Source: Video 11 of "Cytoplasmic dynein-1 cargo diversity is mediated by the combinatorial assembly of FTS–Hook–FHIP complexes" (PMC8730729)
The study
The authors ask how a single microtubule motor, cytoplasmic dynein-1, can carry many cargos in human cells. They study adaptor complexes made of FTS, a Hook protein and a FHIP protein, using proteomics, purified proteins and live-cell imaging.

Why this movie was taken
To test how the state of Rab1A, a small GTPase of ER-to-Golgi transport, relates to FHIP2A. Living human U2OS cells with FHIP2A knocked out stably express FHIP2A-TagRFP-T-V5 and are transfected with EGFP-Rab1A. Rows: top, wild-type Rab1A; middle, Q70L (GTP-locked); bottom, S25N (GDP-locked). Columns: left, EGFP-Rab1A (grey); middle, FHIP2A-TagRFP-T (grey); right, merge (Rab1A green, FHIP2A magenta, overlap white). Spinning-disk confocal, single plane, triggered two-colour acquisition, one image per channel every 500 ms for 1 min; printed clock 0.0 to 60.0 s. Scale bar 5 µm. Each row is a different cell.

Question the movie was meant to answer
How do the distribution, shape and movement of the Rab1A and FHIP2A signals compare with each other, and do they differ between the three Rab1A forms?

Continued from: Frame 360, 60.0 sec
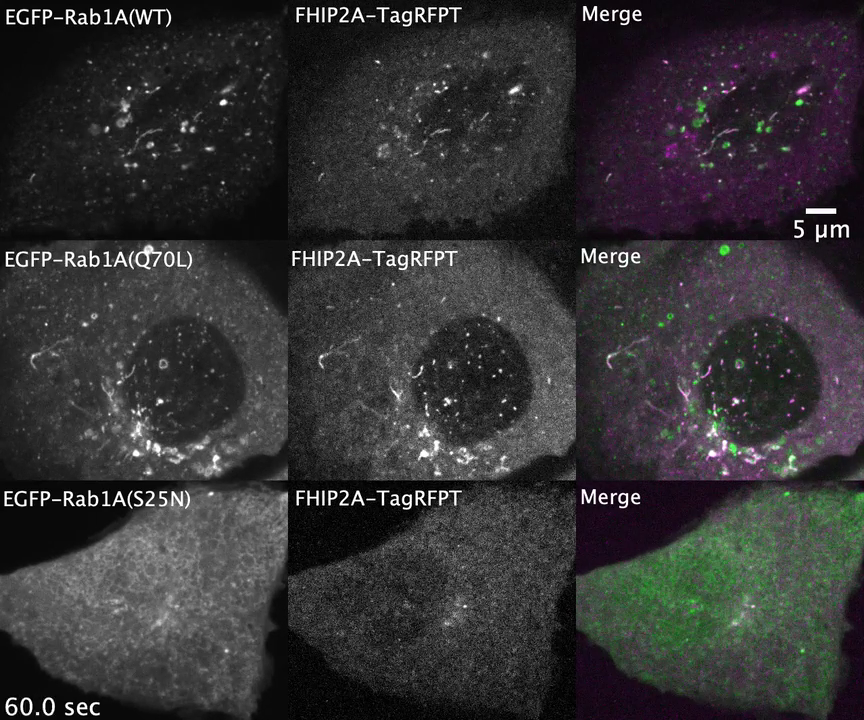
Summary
GTP-loaded Rab1A marks early secretory membranes and recruits effectors. FHIP2A, through FTS and Hook, can link membranes to dynein. In the wild-type cell, both proteins share puncta and tubules. The main tubule stayed nearly still to about 21 s, but other shared rods moved: one paused, then travelled over 3 µm in 2 s and met the main tubule at 26 s. The joined tubule, over 8 µm long at 27 s, then bent, forked, folded into a hairpin and re-extended up to 60 s.

With GTP-locked Q70L, both mark a persistent juxtanuclear cluster and thin tubules that keep remodelling. A bent tubule branched at 2.0 s and drew up into a short body by 10 s. One arm was then pulled out from its junction into a tube of about 5 µm by 21 s. It linked with a second tubule at about 37–39 s to span nearly 10 µm, then shortened from its outer end into a hook by 57.5 s. Opposing motor pulls, elastic recoil, anchoring and joining would probably explain this better than sustained transport, though focus changes could contribute.

With GDP-locked S25N, Rab1A spread through an ER-like meshwork and cytosol. FHIP2A stayed mostly diffuse, except on one row that barely moved and faded somewhat, partly through bleaching.

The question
Partly. In the wild-type and Q70L cells, FHIP2A and Rab1A share many puncta and tubules and change shape together (0.0–2.0, 26–27, 41.5, 60.0 s). The spot patterns of the two channels correlate at about 0.5 in wild type, 0.6 in Q70L and 0.2 in S25N. The overlap is incomplete: some bodies carry mainly one protein. The Rab1A pattern changes fastest in Q70L, but the FHIP2A pattern changes about equally fast in Q70L and wild type. S25N greatly reduces shared membrane, leaving one row near the nucleus (every frame shown).

This supports FHIP2A recruitment depending on Rab1A's nucleotide state. One cell per form, different expression levels and a single focal plane limit the comparison. GDP-locked Rab1A may also leave fewer target membranes. The movie shows neither direct binding nor which motor acts, and gives no microtubule polarity. In other work, FHIP2A bound vesicles coated with Rab1A-GTP but not Rab1A-GDP, and needed its amphipathic helix to do so (PMC12772502).

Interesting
1. In the wild-type and Q70L cells, tubules carry both proteins, whereas many round bodies carry mainly Rab1A. Rab1A-GTP on giant vesicles is enough to recruit FHIP2A (PMC12772502), so high curvature is not strictly required. The amphipathic helix may still favour certain lipids or curved membrane. Moderately sure of the pattern, unsure of the cause. Test: Rab1A-GTP vesicles of varied lipid composition with tubes pulled from them.

2. In the wild-type cell, a ring and an elongated body beside the nucleus stay FHIP2A-rich and Rab1A-poor from 0 to 60 s. Another Rab, or endogenous Rab1, might hold FHIP2A there, or it may be overexpressed protein in aggregates or lysosomes. Confident they persist, unsure what they are. Test: organelle markers, endogenous tagging, Rab1A/B depletion.

3. In the Q70L cell, outer tubules grow, recoil and rejoin while one inner end stays at the same site for most of the minute. It could be a contact with an ER exit site, or a point of balanced dynein and kinesin pulls; kinesins oppose dynein on ER-to-Golgi carriers, and losing dynein makes those carriers tubulate (PMC4021352). Fairly sure of the fixed site; its nature is a guess. Test: image with Sec31 and microtubule plus-end markers, in volumes, with acute motor inhibition.

4. Long tubules may depend on FHIP2A level. In a companion movie of wild-type Rab1A, they abound in the cell re-expressing FHIP2A and are not evident in the knock-out cell. One cell each, so unsure. Test: count tubules against FHIP2A level in many cells.

